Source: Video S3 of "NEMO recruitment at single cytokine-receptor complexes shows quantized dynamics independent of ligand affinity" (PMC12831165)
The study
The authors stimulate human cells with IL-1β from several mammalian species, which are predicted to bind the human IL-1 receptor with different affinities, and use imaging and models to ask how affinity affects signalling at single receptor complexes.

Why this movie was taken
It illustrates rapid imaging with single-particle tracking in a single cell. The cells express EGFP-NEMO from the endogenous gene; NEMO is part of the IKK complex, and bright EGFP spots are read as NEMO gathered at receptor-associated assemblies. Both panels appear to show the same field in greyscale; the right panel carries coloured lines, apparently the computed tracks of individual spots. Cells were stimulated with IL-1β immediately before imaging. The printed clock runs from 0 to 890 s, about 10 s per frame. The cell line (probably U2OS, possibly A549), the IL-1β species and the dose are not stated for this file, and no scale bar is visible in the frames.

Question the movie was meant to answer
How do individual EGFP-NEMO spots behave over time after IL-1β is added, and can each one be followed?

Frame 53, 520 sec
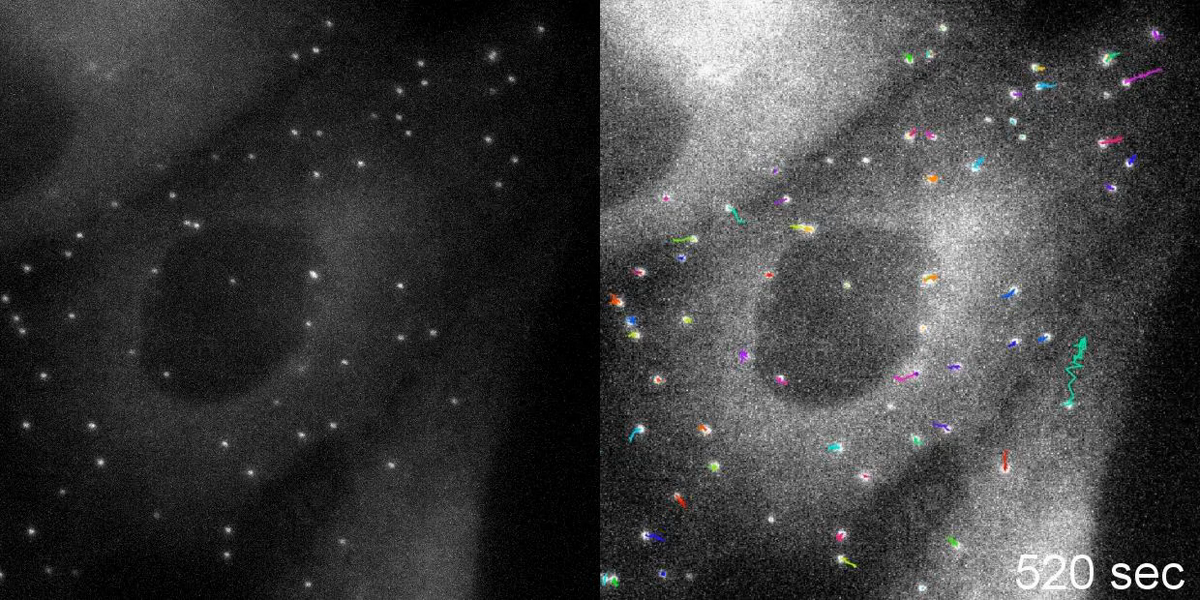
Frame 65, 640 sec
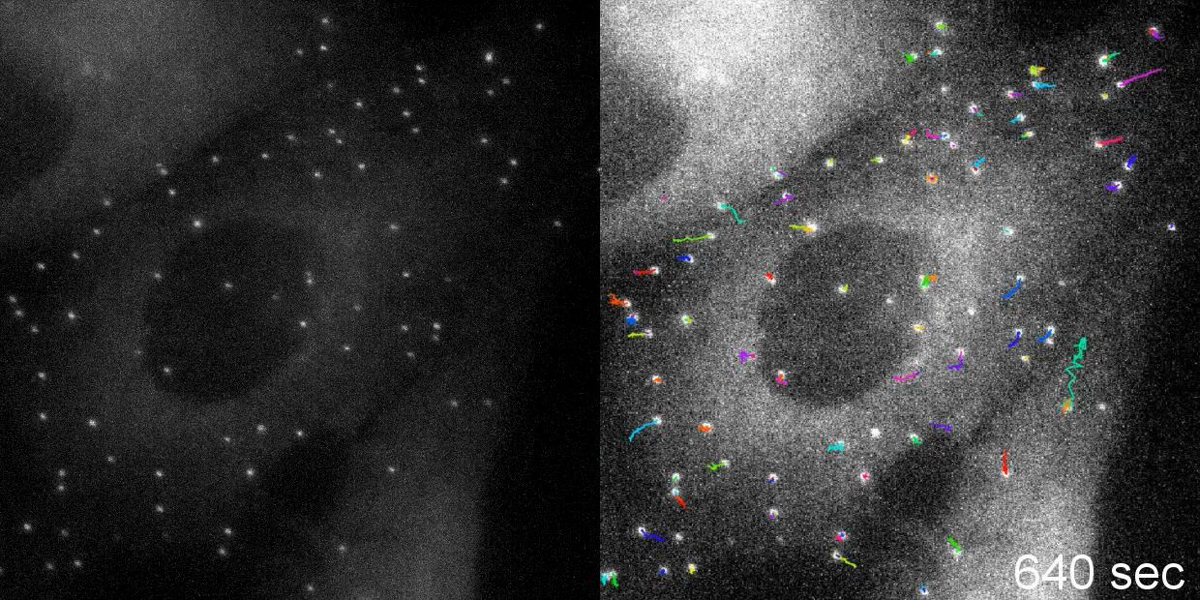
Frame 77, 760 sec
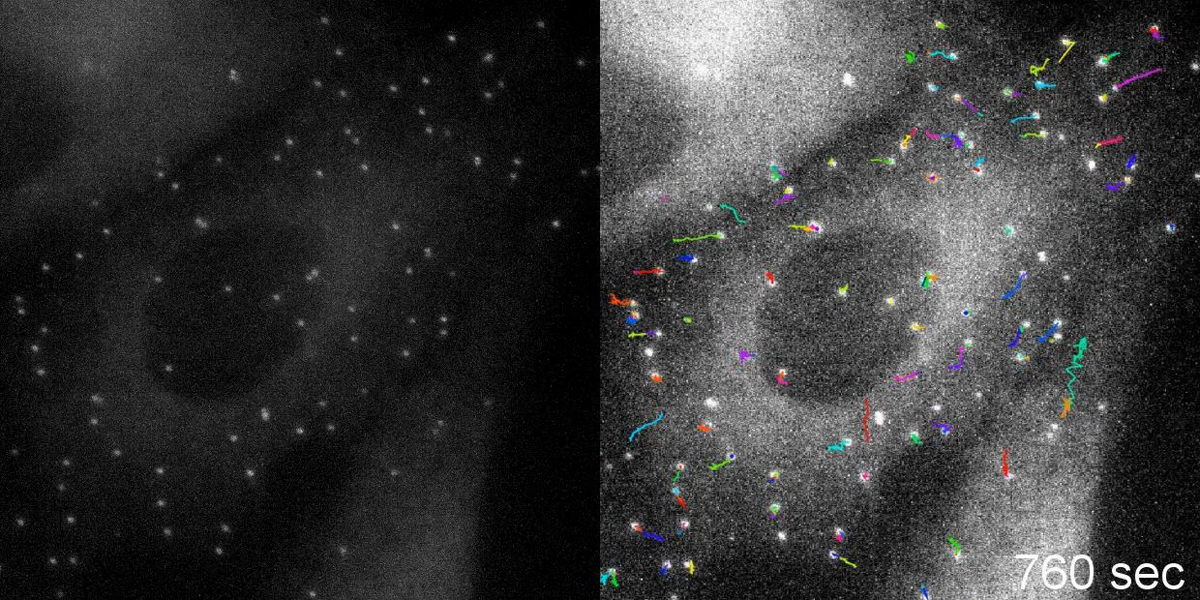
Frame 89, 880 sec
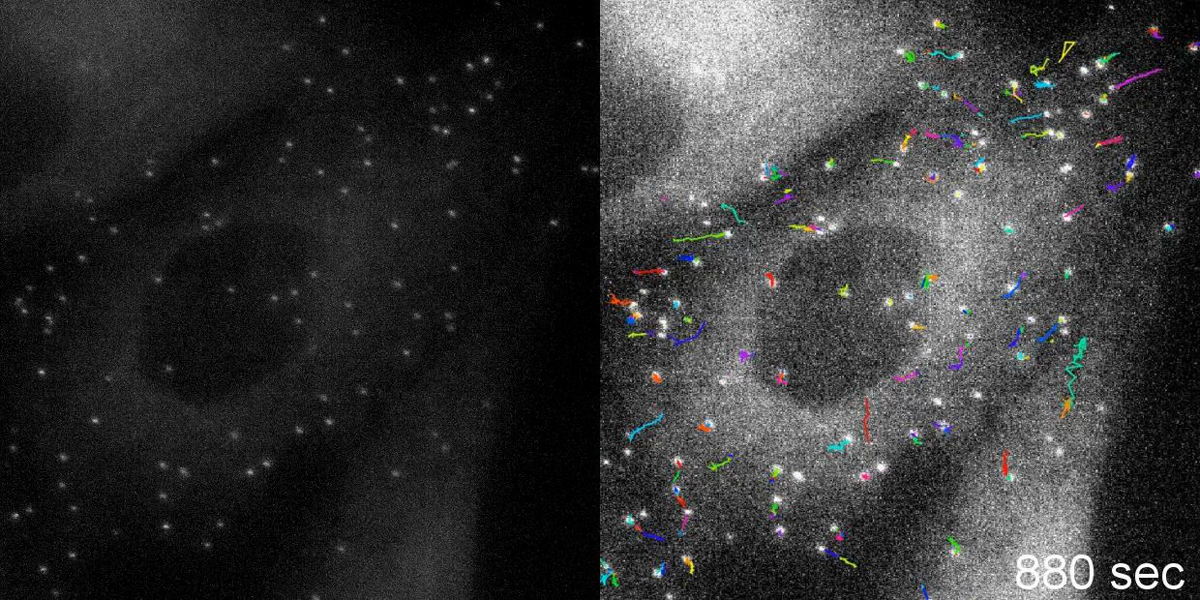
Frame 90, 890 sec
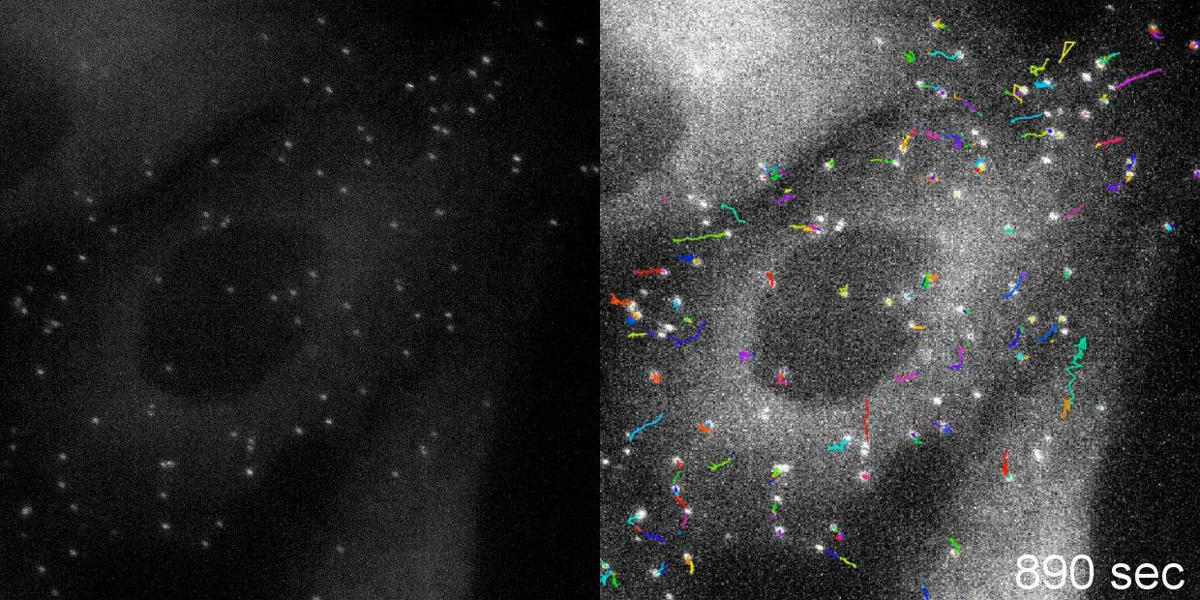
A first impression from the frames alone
Late, abrupt switch of bright, long-fixed assemblies to large jumps. Seen: assemblies that held place for about five to eleven minutes leave abruptly, first at about 550 s and mostly between 650 and 830 s, and then move in 10 s about as far as in previous minutes. They stay bright on leaving. A further example is the spot on the upper border that was present from about 330 s: it leaves at about 790-810 s and reaches the upper nuclear rim by 880 s. Inference: the NEMO-bearing ubiquitin scaffold seems to survive loss of its anchor. Endocytosis of a whole signalling complex, or loss of a cortical tether, would both fit. The key unknown is whether release is timed by the age of each assembly or by a cell-wide change, including light stress, late in the movie.

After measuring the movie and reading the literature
Fixed signalling spots break loose, still bright
In one cell given IL-1β, eleven bright NEMO spots, ten of which had sat almost still for five to eleven minutes, left their places late in the movie, and the ten that could be followed had not dimmed.

What is missing comes first. No marker shows membrane, receptor or vesicle, only one cell was filmed fast, and the two tests meant to separate spot age from clock time both failed to reach significance. The cause is therefore untested.

What is seen is solid. After IL-1β, NEMO gathers into bright spots that shift by under a pixel between frames, in a field that barely drifts. Among 86 bright settled tracks, 67 of which reached 30 frames of age, I accept eleven departures between 550 and 820 s: ten from that set and one just outside it. Ten had been in place for 5-11 min. Seven are abrupt with a convincing successor, one is abrupt but weakly followed, two loosen in stages, and one vanishes. Typical steps rise from 0.86 to 11.5 px, though the second figure rests on seven spots and mostly on three. Flux is kept in the ten that can be followed, and neighbours stay quiet. A free bright spot lies nearby in the next frame in 7 of 11 departures, against 1.8% of control spots. The upper-border spot behaves as described.

The reading that the NEMO-bearing body survives leaving its site is supported; endocytosis is one likely route. The doubled look of departing spots suggests movement between planes of the stack, an inference. A freed cytoplasmic body, or a spot still sliding in the membrane, fits too.

Young spots release less than old ones when all times are pooled (1/2368 against 10/1728, p=0.0012), but old spots exist only late. Old spots alone, early against late, give p=0.21; late spots alone, young against old, give p=0.12, and with the seven best events 0.28 and 0.31. The late cluster thus needs no cell-wide trigger, yet light stress stays open because bleaching is heavy. Departure is not the rule: 55 old bright spots were still fixed at the end. Nor does low NEMO clearly set it off, though three of nine ranked low.

The other two movies are too slow to test this. The paper plots intensity and counts only; it draws internalisation as a model step and reports no change in motion. The nearest opened work tracks NEMO condensates moving and fusing later. What remains new is the switch itself at single spots with NEMO kept. A broken track might be mistaken for dissolution (inference). Next: label IL-1R1 and Rab5, block dynamin, start imaging late at lower light.

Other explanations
1. Loss of tether, leaving a NEMO-ubiquitin body free in the cytoplasm: fits kept flux; not distinguishable from a vesicle (about 27%).
2. Still in the membrane but freed from a corral or adhesion: fits wandering; depth unresolved (about 15%).
3. Cell-wide late change, including light stress: bleaching is heavy and hazard rises with clock. Against: 55 old bright spots stayed, neighbours were quiet. Not excluded; may add to any of the above (about 40% that clock contributes).
4. Identity error: 7 of 11 against 1.8% rejects it for the set, but not for the frame-76 loss or the weak lower-left case.
5. Drift, retraction, repeated frames: rejected.
6. Low NEMO as trigger: not supported; brightness relative to own peak ranked 0.07-0.85 among old spots at the same time in 9 events, though 3 of 9 ranked below 0.2, so a weak tendency is possible.

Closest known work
Nearest opened: PMC9402427. NEMO condensates in IL-1β-stimulated cells tracked as they move and fuse, time 0 being 20 min after IL-1β. Same: bright NEMO bodies that persist and move. Differs: mCherry-NEMO/GFP-TRAF6 cells; passages read show no fixed-to-mobile switch. Left as new: the switch at single spots with kept flux.
PMC10561168 (opened): Myddosomes tethered to the membrane through IL-1R; endocytosis only suggested.
PMC9889916 (opened): NEMO assemblies after IL-1β; mobility shown in vitro.
PMC9223704 (not opened): NEMO in endosomes and multivesicular bodies.
PMC4187570 (not opened): clathrin complexes with the IKK signalosome.
Tarantino 2014 (from memory): could not be opened at the id tried, an untested lead.

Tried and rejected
Slow drift of over 6.5 px is common and was not counted. The pair near (200,222) px merges and separates, not counted. The spot near (311,281) px, present from frame 11, moves off from about frame 79 in 7 px steps; it is not among the 11. My first draft said it was counted, used 7 of 9 and spoke of nine numerically followed spots; these are corrected here. Edge spots and dim pre-existing perinuclear puncta were excluded. The 3-min movies were uninformative.

